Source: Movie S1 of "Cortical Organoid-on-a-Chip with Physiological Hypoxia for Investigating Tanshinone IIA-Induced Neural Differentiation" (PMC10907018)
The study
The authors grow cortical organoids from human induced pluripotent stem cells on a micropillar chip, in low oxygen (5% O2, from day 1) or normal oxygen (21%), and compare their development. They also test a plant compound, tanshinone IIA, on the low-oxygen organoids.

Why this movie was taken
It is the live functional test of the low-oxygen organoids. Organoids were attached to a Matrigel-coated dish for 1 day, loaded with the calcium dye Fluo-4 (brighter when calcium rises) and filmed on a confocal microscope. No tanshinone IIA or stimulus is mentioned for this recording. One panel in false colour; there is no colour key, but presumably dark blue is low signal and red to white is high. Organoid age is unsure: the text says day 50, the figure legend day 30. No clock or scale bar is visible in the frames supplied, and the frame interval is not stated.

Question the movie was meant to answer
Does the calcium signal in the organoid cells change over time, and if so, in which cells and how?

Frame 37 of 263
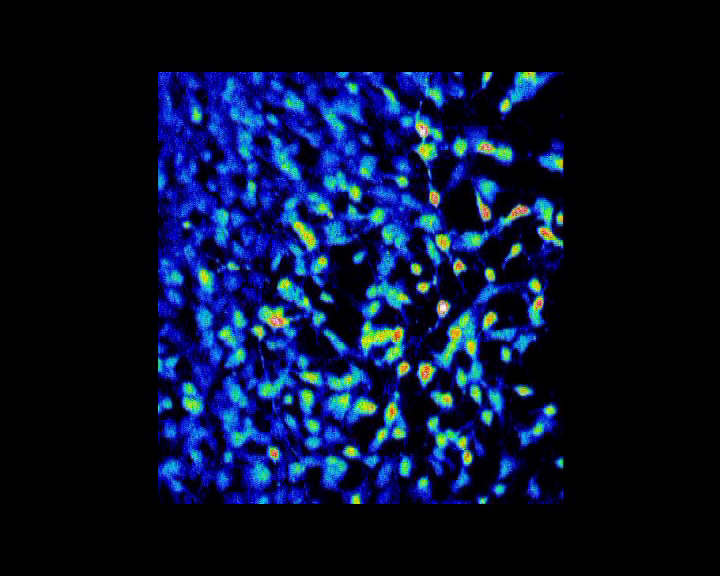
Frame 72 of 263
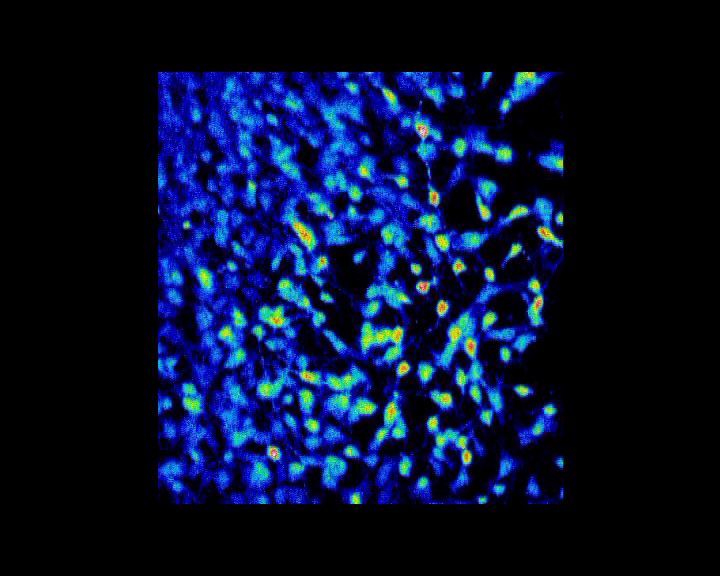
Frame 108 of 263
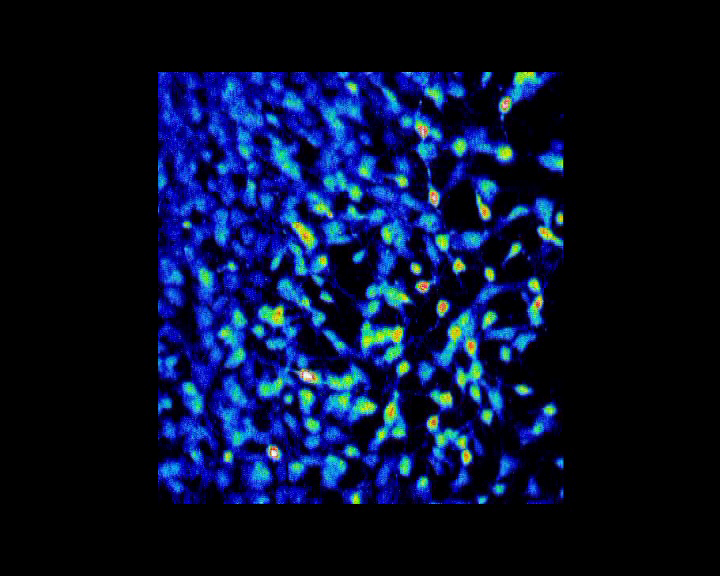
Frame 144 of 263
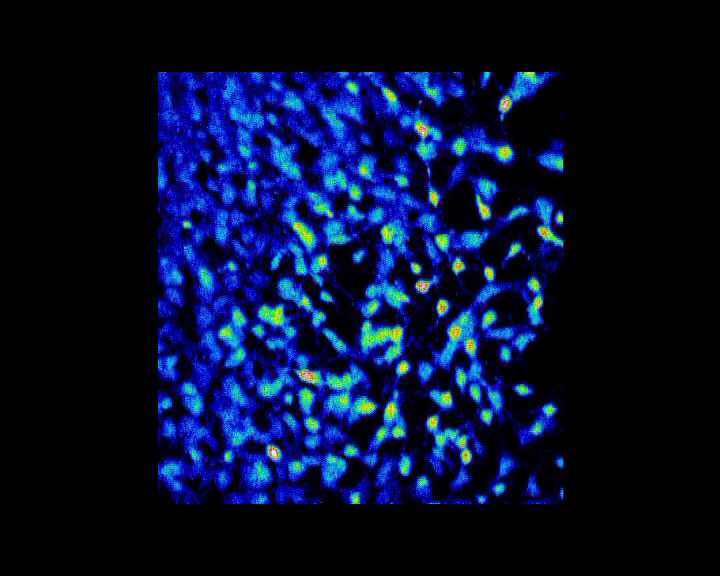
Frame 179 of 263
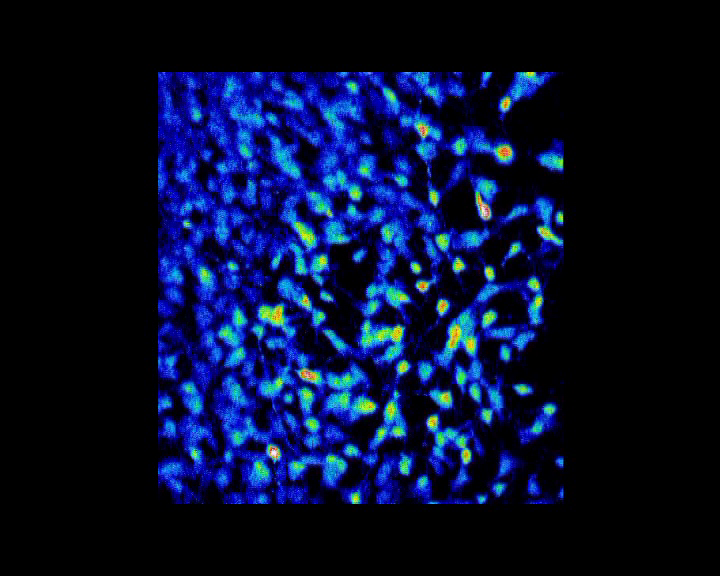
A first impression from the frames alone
One neurite acts as a slow pacemaker, with an early beat near frame 201. Seen: the process lights along most of its length at about 12, 65, 115, 172 and 201, and in its upper part at 262, going dark between. The first three gaps are 50-57 frames, the next 29, and the last about 61. Neighbouring cells do not follow it. Inference: this fits one immature neuron with intrinsic rhythmic firing, and the early beat would be an extra input or a change in excitability. Established knowledge: some immature cortical neurons are intrinsic pacemakers. With so few intervals, regularity is suggestive only.

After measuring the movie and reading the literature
One nerve-like fibre lights in long bouts
In one calcium film of a lab-grown human brain organoid, one long thin fibre switches on abruptly and stays lit for about 9 to 28 seconds at a time, but which cell owns it is not proven and the film is too short to call it a pacemaker.

A long thin process in the lower left of this organoid film really does switch on and off. It is one process in one movie, with no other movie to compare. The file shows 74 distinct images, each repeated three or four times. Line-minus-flank measurements place onsets at frames 12, 65, 115, 172, 201 and 262, exactly where the first reader saw them, and all six appear in all three measured stretches. A whole-field correlation map shows one continuous line and almost nothing else. Flanks stay steady, sharpness is unrelated and the uninverted colours agree, so focus or display does not explain it.

The description of beats is where the report goes wrong. The process stays lit for bouts of 5 to 16 images, 50 of 74 images in all, with further rises inside the long bouts. Matching two cells to the paper's plotted traces gives about 1.76 s per image, so bouts last about 9-28 s and start 14-30 s apart (inferred, figure read by eye).

Two needed tests did not come out well. First, the owner. The line meets a cell body, but that body's upper half does not follow it, its core follows weakly, and 7 of 174 cell bodies do as well by chance. The process may arise there or only pass by. Second, rhythm. The first three of five intervals are alike, and random switching rarely gives that (p = 0.008, chosen after seeing the data; 0.026 for all five). Shuffling the actual bouts gives p = 0.06, and other thresholds make onsets less regular. The "early beat" at 201 is the bout that follows the shortest one. Intrinsic origin cannot be tested without blockers.

The best reading is one neurite in long burst-like or plateau-like bouts. Most rises are largely complete within one image, though those at 172 and 201 take two in some stretches; this suits electrical activity better than a slow calcium wave (inference). Network input, a Fluo-4 buffering effect like that reported in SCN neurons, or a glial process remain open.

The paper does not describe this. Fig. 4E,F, its only figure of this experiment, plots three soma regions; two lie near this process, but the process itself is not plotted. The nearest known result is mouse layer 6b neurons, two of which had intrinsic-type bursts of 8.5-35 s; unsynchronised calcium activity is known in human organoids. What is left as new is a single human example without a mechanism.

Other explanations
1. Intrinsic pacemaker with one early beat (first reader): about 0.15. For: first 3 of 5 intervals are 15, 14 and 16 images; a two-state random (Markov) null gives so low a CV with p=0.008 (chosen after seeing the data) and p=0.026 for all five. Against: shuffling the actual bouts and gaps gives p=0.06; raising the threshold moves the CV from 0.25 to 0.43-0.68, and lowering it to 0.18 gives 0.36; bout length varies threefold. The 'early beat' is the bout that follows the shortest one (172-190).

2. Synaptic or network drive: about 0.35, overlapping with the best explanation. For: irregular bouts fit barrages. Against: no visible cell shares the trace; inputs outside the plane or field cannot be excluded.

3. Fluo-4 buffering causing slow calcium spikes: about 0.1-0.15. For: PMC2835761 reports spikes of 10-100 s in SCN neurons with Fluo-4 or BAPTA, rare with a protein sensor. Against: different cell type; no control here.

4. Glial or radial-glia process: about 0.15. For: Fluo-4 AM is reported to stain glia preferentially, with slow large transients (PMC11727817, abstract only); no marker; the touching cell body is not shown to be the owner. Against: abrupt onsets, repeated re-ignition.

5. A fibre passing the cell body from elsewhere, rather than arising from it: not excluded. It changes the owner, not the bouts.

6. Focus, drift, bleed-through or display artefact: below 0.03. Flanks steady, sharpness unrelated, raw RGB r=0.97, no other thin line follows.

7. Several bundled neurites: about 0.05. The line is continuous and its stretches agree. A separate spot near crop (123,413), active at about frames 12-62 and 179-208, does not share the onsets.

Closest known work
Nearest: PMC4908144 (passages opened). Mouse layer 6b neurons fire slow rhythmic bursts that persist under synaptic block; 2 of 11 regular cells had bursts of 8.5-35 s at 0.01-0.03 Hz. Same: bout length and slow repetition in single cells. Differs: patch recording, juvenile mouse slices, intrinsic origin tested. Left as new: only one example of bouts this long in a neurite of a human organoid, seen by calcium dye, with no mechanism.

PMC6739638 (passages opened): Fluo-4 imaging of human cerebral organoids and their dissociated networks; mostly individual, non-synchronised transients early (16 days after dissociation; days 76-104 in whole organoids). Differs: somata; no neurite bouts in the passages read.

PMC11452489 (passages opened): calcium transients in cultured neurons come mainly from spikes on plateaus and spread into dendrites. Differs: events of hundreds of ms, not tens of seconds.

PMC4877528 (review, passages opened): early cortical calcium activity; says intrinsic pacemaking in developing neocortical neurons remains to be studied in more detail.

PMC2835761 (passages opened): Fluo-4/BAPTA-induced spikes of tens of seconds in SCN; possible artefact parallel.

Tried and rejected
Against my reading: soma upper half does not follow (p=0.26), core weak (p=0.046, ranked 15th of 174 cell bodies by z), 7 of 174 cell bodies pass by chance, no onset-locked soma step (z=1.15); so my first claim that the process belongs to this cell body was narrowed. The rise at frame 229 is seen in one stretch only and was dropped; onset at 201 is slow in the middle stretch (33% in the first image) and at 172 in the upper and lower stretches (61%). Regularity is ambiguous: p=0.026 (Markov), 0.06 (shuffle), threshold-dependent CV. Bout length did not clearly predict the next gap (r=-0.40, four pairs).

Rejected rivals: focus or tissue shift (sharpness correlation -0.06 and 0.09); colour-inversion artefact (raw RGB r=0.97); duplicated frames (statistics redone on 74 images); border cluster as driver, no evidence (high-passed r=0.08 at zero lag, at most 0.13 over lags -4 to 4).

Faults: one script failed on syntax and was rerun. The lower stretch was traced about 2 px off centre, so its amplitudes are low; two short re-traced segments beyond the middle were off the line and carry no evidence on timing.

